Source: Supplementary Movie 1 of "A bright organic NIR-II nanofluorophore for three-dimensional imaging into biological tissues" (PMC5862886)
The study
The authors make p-FE, an organic dye (FE) enclosed in a PS-g-PEG polymer particle about 12 nm across that dissolves in water and emits in the second near-infrared window (1000–1700 nm). They test it as an injected imaging agent in mice.

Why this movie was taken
It tests fast wide-field imaging of blood flow in brain vessels of a living C57 mouse, through intact scalp skin and skull, with no craniotomy. Recording followed tail-vein injection of p-FE (200 µL). The single channel is p-FE fluorescence above 1100 nm, excited at 808 nm and recorded with an InGaAs camera; the blue-white shade is presumably intensity. It is a 2D projection, not an optical section. Exposure 2 ms, 47.6 frames per second (about 21 ms per frame). The printed clock reads 2.436 s in the first usable frame and 25.074 s in the last; its zero point is not stated. Many file frames may be repeats. No scale bar; no vessels are labelled.

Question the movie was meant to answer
After injection, where and when does fluorescence appear in the field, and how does it change over time?

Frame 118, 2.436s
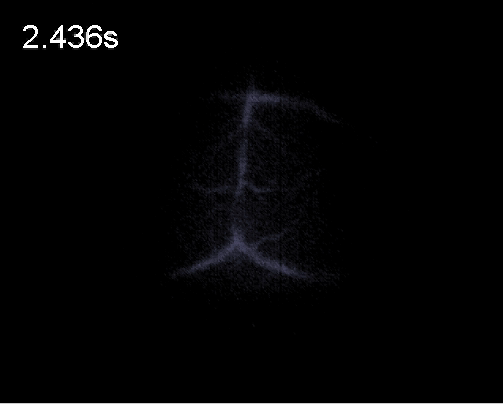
The system is the blood circulation of a living mouse brain, seen from above through intact scalp and skull. Blood normally reaches the cortex through the carotid and vertebral arteries, crosses pial arteries, arterioles and capillaries, then collects in cortical veins that empty into the large dural sinuses. Dye injected into a tail vein must first pass through the right heart, lungs and left heart. p-FE, a particle of about 12 nm, should stay in the plasma over these seconds, so its fluorescence reports where labelled blood has arrived, not neural activity.

p-FE has just entered the head. The field is blank when the clock reads 0 s; the presumed confluence of sinuses rises above the display floor at about 0.6 s, the sagittal and transverse sinuses at 0.8 to 0.9 s, and a pair of mid-cortical veins at about 0.9 s. A faint haze between vessels follows at about 1.7 s. The rise pauses near 2 s and then resumes. No artery or middle cerebral tree is seen first, but the widest, brightest vessels would cross the floor first even if smaller ones already carry dye, so this order is not a measured flow order. The lateral veins at the rostral end of the sagittal sinus are probably the rostral rhinal veins, which in mice link it to the superficial temporal vein [PMC4466257].

Around 2.1 s the head jerks caudally by 3 to 4% of the sagittal sinus length and returns within about 0.2 s, probably a breath.

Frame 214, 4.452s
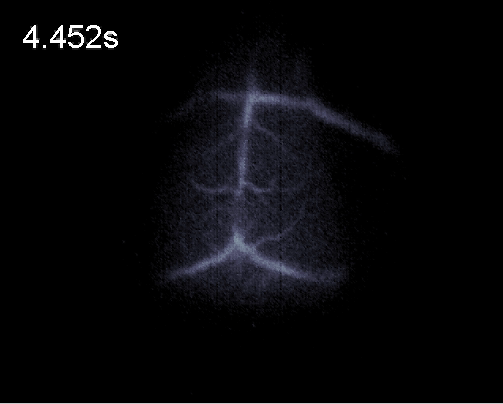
Labelled blood keeps arriving and venous drainage is filling, but the inflow comes in a wave rather than steadily. p-FE signal climbs in every vessel already visible, most steeply from about 2.4 to 3.4 s, then nearly levels off from about 3.8 s. The presumed confluence, for instance, gains only a few percent between 3.8 and 4.45 s. An uneven injection, or uneven delivery from the tail, could produce such a step; the movie does not say which.

The presumed transverse sinuses and their meeting point become brightest. This confluence also normally receives deep-brain blood through the straight sinus, which could explain why it outshines the dim stretch of sagittal sinus just rostral to it; thicker overlying tissue could too. One rostral lateral vein becomes visible progressively farther from the midline, its outer part reaching half of its local level about 0.6 s after its inner part, while its partner shows only faintly by the end. In mice these veins continue into the superficial temporal vein [PMC4466257], so outward drainage is possible, but a weak outer segment rising above detection would look the same.

While the brain's vessels level off, this outer segment and the tissue toward the snout keep gaining, a first hint of slower extracranial supply. The haze between vessels strengthens too, consistent with p-FE in unresolved capillaries and small vessels, plus scattered light.

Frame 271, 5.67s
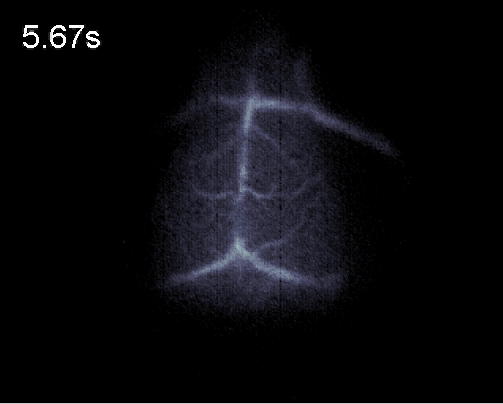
A second wave of labelled blood arrives. The brain's vessels stay almost level until about 4.8 s, then p-FE signal climbs again: by 5.55 s the presumed confluence has gained about 15%, the sagittal sinus about a quarter and the mid-cortical veins about a third. The haze over the hemispheres gains more than half, which fits labelled plasma filling unresolved small vessels and slower paths, without requiring leakage into tissue. The delayed second rise argues that dye is still being delivered in pulses rather than as one bolus.

The rostral lateral vein gains about a fifth near the midline and a third farther out, while streaks toward the snout about double from a low level. Tissues in front of the brain therefore seem to be joining the filling later. No arterial tree emerges.

By the last moment the whole head is displaced furthest caudally, by 3 to 4% of the sagittal sinus length. A similar jerk came at 2.1 s, so this is probably another breath about 3.6 s later. Fine cortical veins smear during the jerk, and the outer rostral lateral vein dims as it begins.

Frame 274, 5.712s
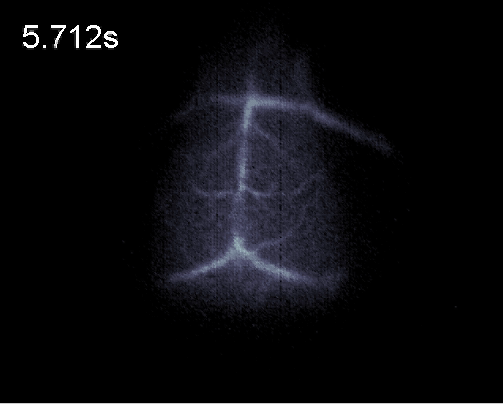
The mouse's head starts back from its jerk here, while the filling of its brain vessels does not measurably advance. Only 42 ms separate these moments, about two camera exposures, whereas p-FE has been building up over seconds. The midline sinus, the presumed confluence and the mid-cortical veins move rostrally together, recovering about a third of the displacement. A breath is the likeliest cause: this is the second such jerk, about 3.6 s after the one near 2.1 s, and two do not yet establish a rhythm.

The fine cortical veins show no net gain or loss of definition, and the large sinuses stay as bright. The outer part of the brighter rostral lateral vein, however, weakens by roughly a fifth. Washout confined to this vein is unlikely in 42 ms. A breath drawing blood from a vein that drains toward the neck could do it, and so could the head being out of its resting position, so this moment alone cannot decide. Dye clearance has not begun to show.

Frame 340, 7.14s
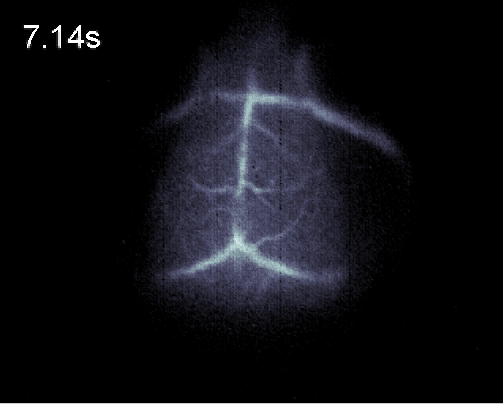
The brain's vessels are filling strongly, and the gain is widespread. p-FE signal rises by about 40% in the presumed sagittal sinus and by more than half in the haze between vessels, with no sign of washout. The rise steepens just after the jerk at 5.67 s, as it also did after the one at 2.1 s. Breaths may help to push labelled blood through, but the present rise began near 4.8 s, before the jerk, so they are not its only cause. Late injected dye, slow transit through the brain or early recirculation could each contribute.

The outer part of the brighter rostral lateral vein first sinks further, to its lowest near 5.75 s. It then refills and by about 6 s is back at its level before the jerk, after which it strengthens to well above it. Its partner becomes traceable farther from the midline. The head springs slightly past its resting place and is settled by about 5.9 s, so refilling continues a little after movement has stopped; this gives a change in venous volume some support.

Small cortical veins between the mid-cortical pair and the confluence emerge and persist, favouring filling. The sagittal sinus just rostral to the confluence remains comparatively dim as its surroundings brighten, making greater depth or thicker overlying tissue a somewhat likelier explanation than delayed filling.

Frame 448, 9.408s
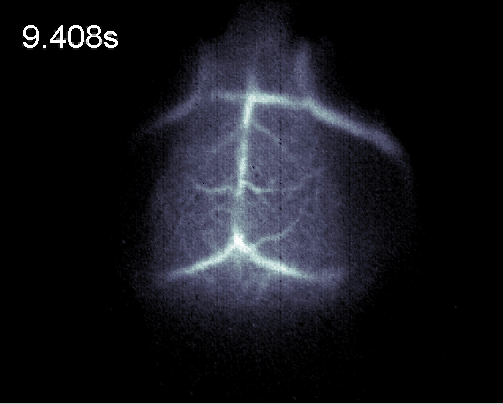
Labelled blood is still accumulating everywhere, and the tissues in front of the brain now gain proportionally most. p-FE signal rises by about a quarter in the presumed sagittal and transverse sinuses, about 40% in the haze over the hemispheres, and 70 to 100% in the dim rostral lateral vein and the paired streaks toward the snout. These streaks meet the rostral lateral veins where they bend. In mice the rostral rhinal veins join the superficial temporal vein, which begins near the eye as the angular and supraorbital veins [PMC4466257], so the lateral vessels probably carry both brain and facial blood. Faint signal also grows along the side of the head, probably from scalp and muscle filling through slower extracranial routes.

A rapid pulsation shows in the rostral lateral veins and snout streaks at about 4.8 per second, or nearly 290 per minute. This is probably the heartbeat reaching these superficial veins, directly or from neighbouring arteries.

Within the brain, the fine cortical veins gain contrast more slowly than the haze rises, as expected if dye is spreading through unresolved small vessels around them, with scattered light adding to it; leakage is not needed. The dim sagittal segment just rostral to the confluence brightens but stays weaker than its neighbours, as expected if it is deeper or more thickly covered. No washout is visible.

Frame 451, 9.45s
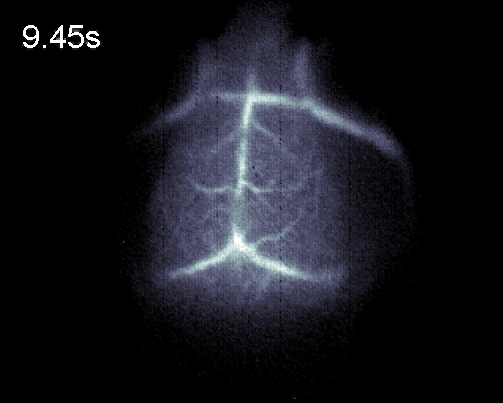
The system does not detectably change in these 42 ms. The head stays in place, the sinuses keep their p-FE signal, and the fine cortical veins keep their definition, so any vein that looks sharper here differs by no more than single-exposure noise. Dye builds up over seconds, far too slowly to show in two exposures. The weak contrast of fine veins at 9.408 s therefore still fits rising haze from filled small vessels.

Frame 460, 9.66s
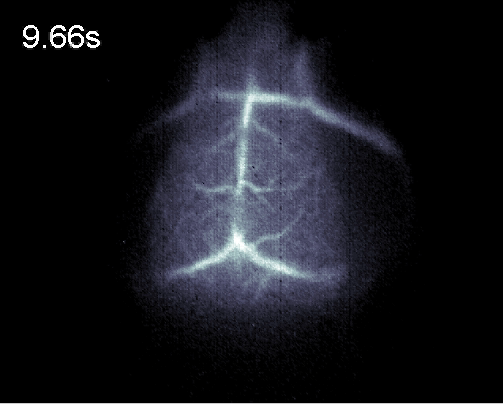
The mouse takes what is probably a breath: its head jerks and returns while its brain vessels show no clear further filling. The sinuses, confluence and cortical veins travel caudally together, are furthest out near 9.58 s at 3 to 4% of the sagittal sinus length, and are back, even slightly past their resting place, by 9.66 s. This is the third such jerk, after those near 2.1 and 5.67 s. The head was still in between, so the spacings of about 3.6 and 3.9 s look like a true, very slow rhythm.

Fine cortical veins smear while the head moves and begin to recover on its return. Both rostral lateral veins and the snout streaks weaken, while the confluence and midline sinus essentially hold their p-FE signal. The lateral veins lose a fifth or more of their signal without becoming wider, so defocus is a poor explanation. They connect to the superficial temporal vein, which drains to the external jugular [PMC4466257]. An inspiratory fall in chest pressure could therefore draw blood out of them and shrink their volume. Washout confined to these veins is unlikely this quickly.

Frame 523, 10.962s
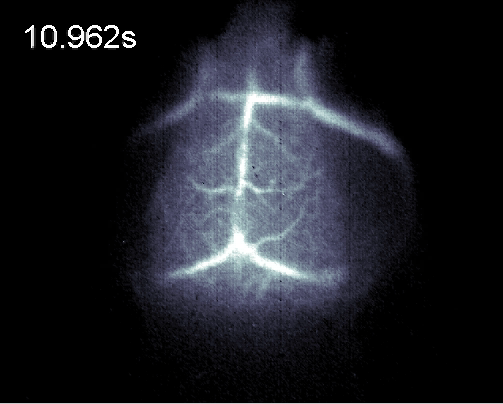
Labelled plasma builds up again across the whole head, and the rise quickens just after the breath-like jerk. p-FE signal gains about a fifth to a quarter in the sinuses and about 30% in the haze, with over half of that present by about 10.3 s. Because brain and extracranial vessels brighten together, a rising dye level in the shared arterial supply is likelier than a local change in brain flow. A quickening also followed the earlier jerks at 2.1 and 5.67 s, so breaths may help to deliver dye still held in large veins; this remains a guess. Recirculation is plausible by now, since a mouse's heart pumps roughly its whole blood volume in several seconds.

Both rostral lateral veins and the snout streaks refill over about half a second and then strengthen further. The head is already still by about 9.8 s, before this recovery is complete, so venous refilling explains the dip better than tilt. The brighter vein can now be followed as it bends caudally along the side of the head, consistent with the superficial temporal vein. Both veins still pulse about 4.7 times per second, probably with the heart.

Fine veins rostral to the confluence and just caudal to it also become clearer. The confluence is now nearly saturated, so it may hide further filling.

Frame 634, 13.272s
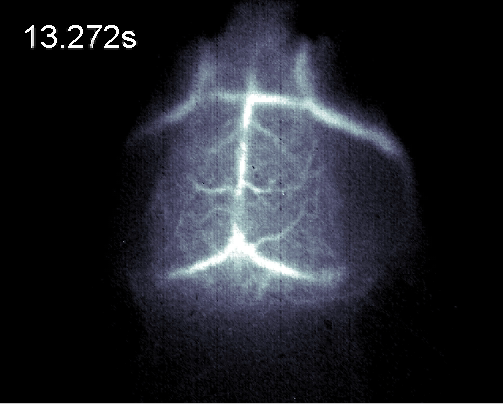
The brain's own vessels reach their peak while the slower tissues outside it are still filling. p-FE signal in the sinuses, mid-cortical veins and haze tops out at about 11.8 s and then stays level, apart from a slight fall in the mid-cortical veins; the confluence is too near saturation to judge. Meanwhile the dim rostral lateral vein and the streaks toward the snout gain about a third, and the haze over the snout and neck strengthens too. Scalp, facial and muscle beds probably take up labelled plasma more slowly, or drain it by longer routes, as the dye level evens out across the circulation. The dim vein now joins its snout streak in a continuous curve, which strengthens the case for facial drainage.

Thin vessels along the lateral margins of both hemispheres and beside the transverse sinuses gain contrast slowly, in step with the facial vessels rather than with the mid-cortical veins. They may lie in the scalp instead of on the cortex. No general washout appears, so p-FE probably remains in circulating plasma.

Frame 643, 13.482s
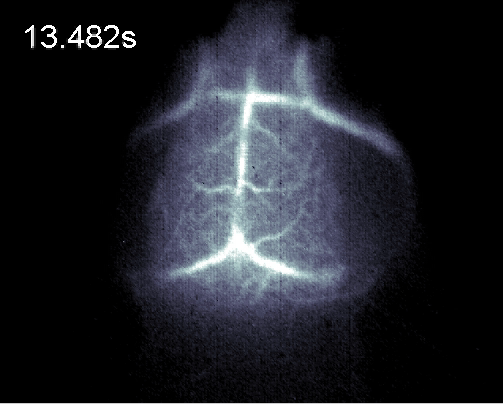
The mouse makes another breath-like jerk, while its brain vessels neither fill nor clear detectably. The sinuses, confluence and cortical veins move caudally together, lie furthest out at about 13.40 s, and are back by 13.48 s. This is the fourth such jerk, 3.8 s after the one at 9.58 s, and the head stays still in between. The rhythm is therefore about one jerk every 3.6 to 3.9 s, or 15 to 17 per minute. That is far below the 75 to 97 breaths per minute reported for isoflurane-anaesthetised mice [PMC4858227], so if these are breaths, the anaesthesia is probably deep.

Both rostral lateral veins and the snout streaks dim again, by about a fifth in the lateral veins, as at 9.66 s. They do not widen, and the nearby snout tissue and the large sinuses do not dim with them. This selective fall favours a brief loss of blood volume from veins that drain to the external jugular over washout, tilt or focus. Fine cortical veins smear during the movement and begin to recover on its return. The sinuses hold their p-FE signal, fitting the plateau.

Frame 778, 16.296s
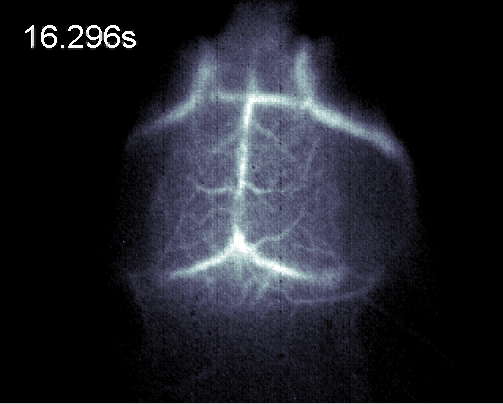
The brain and the tissues around it now diverge: the brain's vessels pass their peak while extracranial vessels keep filling. p-FE signal falls steadily from about 14.1 s, by roughly 10% in the presumed sagittal and transverse sinuses and slightly more in the mid-cortical veins and haze. The confluence appears to fall less, but it was near saturation. The dim rostral lateral vein and its snout streak strengthen, and a curved vessel along the caudal edge of the head becomes distinct, probably extracranial. The brain's rapid circulation probably received the concentrated early plasma first; as dye spreads into slower facial, scalp and body beds, its level in arterial blood would fall. The decline is modest, so p-FE is probably redistributing rather than clearing.

The sinuses keep the same width and the head stays still, so focus drift or tilt is an unlikely cause of the decline. Thin vessels at the lateral margins gain contrast while the mid-cortical veins and the vein curving into the confluence lose it. This split again suggests that the former are extracranial and filling late. The rostral lateral veins refill within about a second of the jerk, as expected if they had briefly lost blood volume.

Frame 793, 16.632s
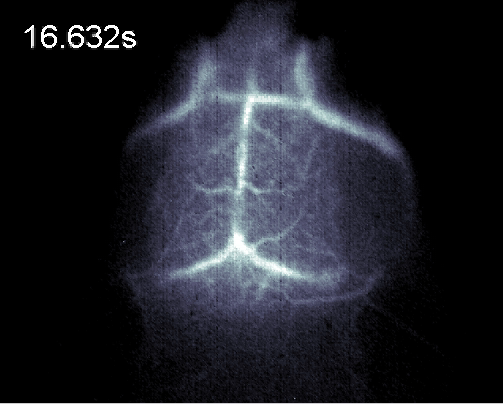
The circulation shows little new filling or clearance over this third of a second. p-FE stays in the sinuses, cortical veins and surrounding haze at nearly the same level. Any further fall, about 2% in the sagittal sinus, is in the direction and at the pace of the earlier decline, but the interval is too short to measure it well. That fits continuing slow redistribution of labelled plasma through the body.

The rostral lateral veins and snout streaks end slightly dimmer. Their brightness normally rises and falls by about 2% with each pulse, roughly 4.7 times per second, so a change this small need not mean a loss of dye or a tilt. No whole-head, out-and-back movement like those near 9.58 and 13.4 s occurs here.

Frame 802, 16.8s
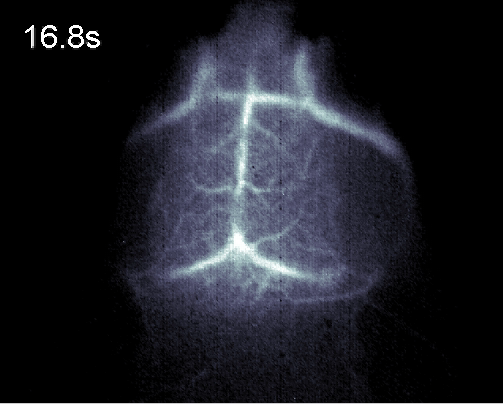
The mouse makes another quick jerk, probably a breath, without detectable filling in its brain vessels. The sinuses, confluence and mid-cortical veins move caudally together to about 16.72 s, then return by 16.8 s. This fifth jerk follows the previous one by 3.3 s, compared with 3.6 to 3.9 s before, and the head was still in between. The rhythm is therefore slow and slightly irregular, and not a sampled part of faster breathing. Gasping-like breathing with low frequency and large volume has been described in deeply anaesthetised mice [PMC12820793]; whether that applies here is a guess.

Fine cortical veins blur while the head is moving and sharpen again as it comes back, an effect of the movement itself. The rostral lateral veins lose roughly a tenth to a fifth of their signal at the same time, without widening, as they did with the two jerks before. Suction of blood toward the chest through the external jugular pathway would explain this better than focus. The large sinuses hold nearly the same p-FE signal, consistent with slow redistribution in circulating plasma.

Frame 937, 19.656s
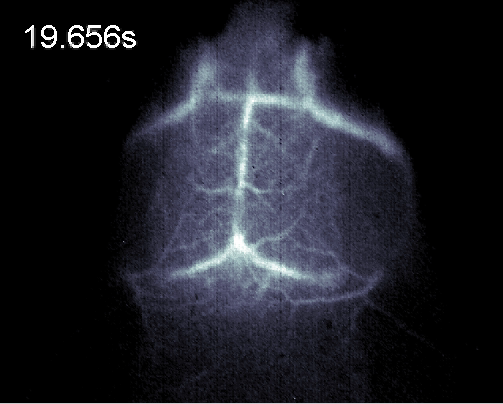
The divergence between brain and surroundings continues: the brain's vessels ease slowly while extracranial paths keep gaining dye. p-FE signal slips by only 1 to 3% in the presumed sinuses, far more slowly than before 16.3 s, and the haze thins slightly. Meanwhile the dim rostral lateral vein refills within about a second of the jerk and then gains a little. The curved vessel along the caudal edge of the head becomes much more distinct, its contrast rising by about half. A thin vessel running caudally and outward beyond it, probably in the neck or ear region, also becomes traceable, as do fainter ones on the other side of the neck. This fits plasma dye evening out between brain and body, with circulating blood still well labelled.

Fine vessels beside both transverse sinuses and along the lateral margins of the hemispheres also gain contrast steadily, while the mid-cortical veins lose a little. Better focus would sharpen both groups together. Those gaining vessels converge on the caudal-edge vessels and share their late timing, so they are probably in the scalp or ear rather than the cortex.

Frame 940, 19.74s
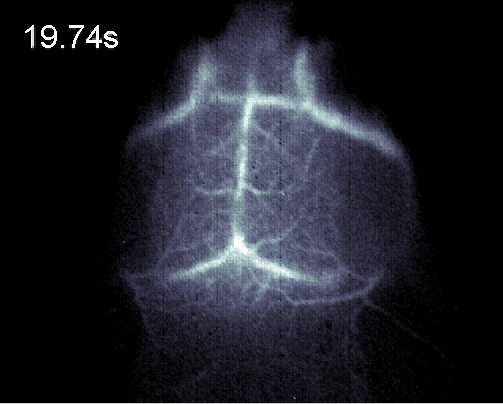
The mouse's head starts another jerk, probably a breath, while its vessels neither gain nor lose dye detectably in 84 ms. The head is still for the first half, then the transverse sinuses and confluence, and less so the rest of the brain, shift caudally by the end. The four earlier jerks with the head at rest between them came 3.3 to 3.9 s apart, and this onset comes about 3 s after the last, so a breath is likelier than drift, although no return is visible yet.

Fine cortical veins lose definition as the movement begins, and the dim rostral lateral vein looks blurrier along its outer part. The thin neck or ear vessel remains traceable, so its appearance by 19.656 s does not seem to depend on this movement. The confluence and transverse sinuses keep nearly the same p-FE signal, as expected if redistribution through the plasma continues over seconds.

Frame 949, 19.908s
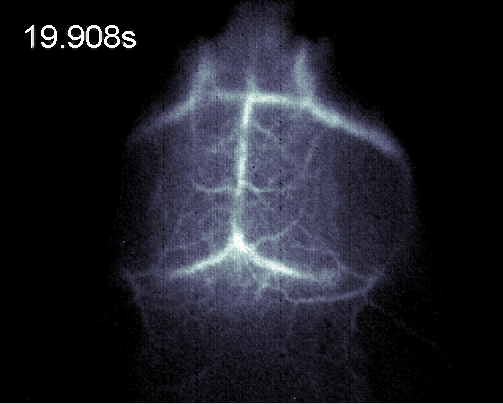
The mouse's head completes the movement that began by 19.74 s, and the return makes a breath much likelier than drift. The rostral venous junction, mid-cortical veins and confluence travel together, lie furthest caudally around 19.82 s, then move back to near rest by 19.91 s. This is the sixth such jerk since the recording began, 3.1 s after the one at 16.72 s. With nothing comparable in between, the spacings of 3.1 to 3.9 s describe slow, somewhat irregular breaths.

As the head returns, the rostral lateral veins and snout streaks are again dimmer, by about 10 to 20%, without becoming wider, while fine cortical veins regain definition. A shift in focus would be expected to widen and soften these veins as well as dim them, so a brief loss of venous volume is the better explanation. The thin neck or ear vessel may look fainter here, but only slightly. The large sinuses keep nearly the same p-FE signal, so plasma dye shows no detectable change.

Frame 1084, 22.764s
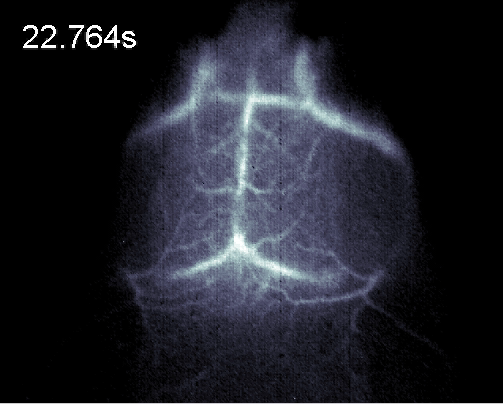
The brain stays at its redistribution plateau while vessels outside it go on filling. p-FE signal in the presumed sinuses and the haze is flat, and plasma remains well labelled. The dim rostral lateral vein and its snout streak recover over the first second, well after the head has come to rest, then hold. This supports veins that lost blood volume during the breath and refilled, rather than a tilt.

The caudal-edge vessel, the thin neck or ear vessel, its fainter counterparts on the opposite side and fine vessels beside both transverse sinuses all gain contrast steadily across the interval. The mid-cortical veins do not sharpen with them, so better focus is unlikely. These vessels are probably scalp, ear and neck vessels still receiving labelled plasma through slow beds, even though the dye level in the brain is no longer changing. Their slow, even rise without any matching fall in the sinuses fits redistribution with little clearance.

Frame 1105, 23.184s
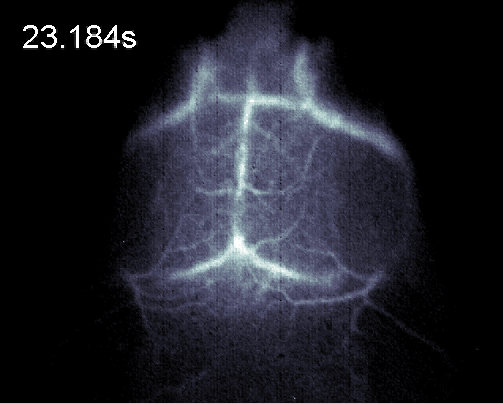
The mouse's head probably starts another breath at the end of this interval, while its circulation shows no clear filling or clearance. The rostral venous junction, mid-cortical veins and transverse sinuses hold position until about 23.14 s, then move caudally together by 23.184 s. No return is visible yet, but the onset comes about 3.4 s after the previous one, within the earlier spacings of 3.1 to 3.9 s, so drift is unlikely. The head was at rest throughout the gap, so breaths between these jerks, if any, move it far less.

Fine cortical veins lose definition as the shift begins. The caudal-edge vessel and the thin neck or ear vessel persist. p-FE signal in the large sinuses barely changes, consistent with well-labelled plasma at its redistribution plateau.

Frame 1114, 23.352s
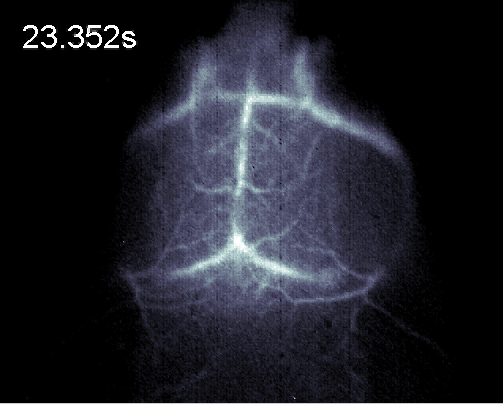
The mouse's head completes the movement that began by 23.184 s, so a breath is now likelier than drift, and its brain vessels show no detectable filling or clearance. The rostral venous junction, mid-cortical veins and confluence travel caudally together until about 23.27 s and are back at rest by 23.352 s. This seventh jerk follows the one near 19.82 s by about 3.4 s. All seven have nearly the same size and fall 3.1 to 3.9 s apart, about 17 per minute. That is very slow for an anaesthetised mouse, where 75 to 97 per minute has been reported under isoflurane [PMC4858227], so deep anaesthesia is a reasonable guess.

As the head returns, the rostral lateral veins and snout streaks are 10 to 20% dimmer, again without widening, while fine cortical veins regain definition. The thin neck or ear vessel stays almost unchanged. The repeated, selective dip favours blood leaving veins that drain toward the neck with each breath. The large sinuses keep nearly the same p-FE signal, as expected for dye still circulating in plasma.

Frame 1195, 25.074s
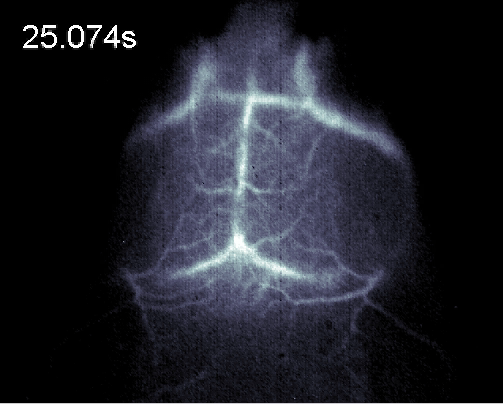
The brain's circulation remains near its redistribution plateau, and the slower extracranial vessels recover from the last breath-like jerk and keep filling. p-FE signal in the dim rostral lateral vein and its snout streak climbs back over about a second and then holds. The head is already at rest when most of this recovery takes place, so venous refilling is likelier than a slowly relaxing tilt.

By the end, fine vessels rostral to both transverse sinuses, the caudal-edge vessel, and the neck or ear vessel with its counterpart are at their clearest. They have gained contrast gradually, without a matching rise in the mid-cortical veins, so late filling of scalp, ear and neck vessels explains them better than focus. The brain's sinuses regain only about 1% in this interval.

Across the movie, the brain's venous system filled first, in steps, peaked near 12 s and then eased by about a sixth in the sagittal sinus and a fifth to a quarter in the mid-cortical veins and haze, while facial and caudal vessels kept gaining dye. Plasma is still well labelled at the end, so p-FE has mostly redistributed rather than cleared. No separate arterial phase was resolved.

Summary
In the mouse brain, arterial blood crosses cortical capillaries and collects in cortical veins, which drain into the dural sinuses. p-FE labels the plasma, so its signal follows where labelled blood has arrived. The field is blank at clock 0 s; the presumed confluence of sinuses appears at about 0.6 s, and the sagittal and transverse sinuses and mid-cortical veins by about 0.9 s. Filling then comes in steps: a pause near 2 s, a steep rise to about 3.4 s, a near-plateau from 3.8 to 4.8 s, and a longer rise to a peak at about 12 s. From about 14.1 s the brain's signal falls, most of it by 17 s, to about five-sixths of its peak in the sagittal sinus, then stays level from about 20 s. Meanwhile vessels toward the snout and along the caudal head and neck gain dye later and for longer. The likeliest cause is plasma dye evening out between fast brain and slower extracranial circulation. Well-labelled blood remains at 25.074 s, so little has cleared. Seven brief head jerks, probably slow breaths, each make the lateral veins in front of the brain dim and refill.

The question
The movie answers this partly. Fluorescence is first seen in the presumed confluence (about 0.6 s), then the other dural sinuses and mid-cortical veins (0.8 to 0.9 s), then as haze over both hemispheres (from about 1.7 s). The outer rostral lateral veins and snout streaks follow from about 2 to 4 s. The brain peaks near 12 s and then eases; vessels of the caudal head and neck emerge from about 13 s and are still gaining at 25.074 s. The clock's zero relative to injection is unstated, so true transit time is unknown. The display floor favours the widest vessels, so first appearance is not a strict flow order. No separate arterial phase or flow direction is resolved. Near-saturation and scatter limit comparisons of intensity.

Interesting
1. Fine vessels near the transverse sinuses and lateral margins are probably in the scalp or ear, not the cortex. Their contrast rises throughout, while mid-cortical veins peak near 12 s and lose about a quarter. They also converge on the caudal-edge vessels by 25.074 s. Confidence is fairly high; reflecting the scalp or depth-resolved imaging would test it.

2. The two rostral lateral veins fill unequally. They are probably rostral rhinal veins continuing into superficial temporal veins, which in mice also receive blood from around the eye [PMC4466257]. The dimmer one carries less than half the signal of its partner near 9.4 s and about two-thirds by 19.7 s. The sides may differ in transit time, or in their mix of brain and facial blood. The asymmetry is clear but its cause is not. Repeat injections with the head levelled, or selective vein occlusion, would help.

3. Breathing and heartbeat both appear in these veins. Head jerks recur every 3.1 to 3.9 s (2.1, 5.67, 9.58, 13.40, 16.72, 19.82 and 23.27 s), with no comparable movement between. In the later, well-filled jerks the lateral veins lose about 10 to 30% of their signal without widening and refill over half a second to a second, after the head is at rest; the large sinuses hardly change. This favours blood being drawn toward the chest over tilt or focus. The same veins pulse about 4.7 times per second, or 280 per minute, probably with the heart. Such slow breathing suggests deep anaesthesia. Respiratory and cardiac recording alongside the imaging would test this.

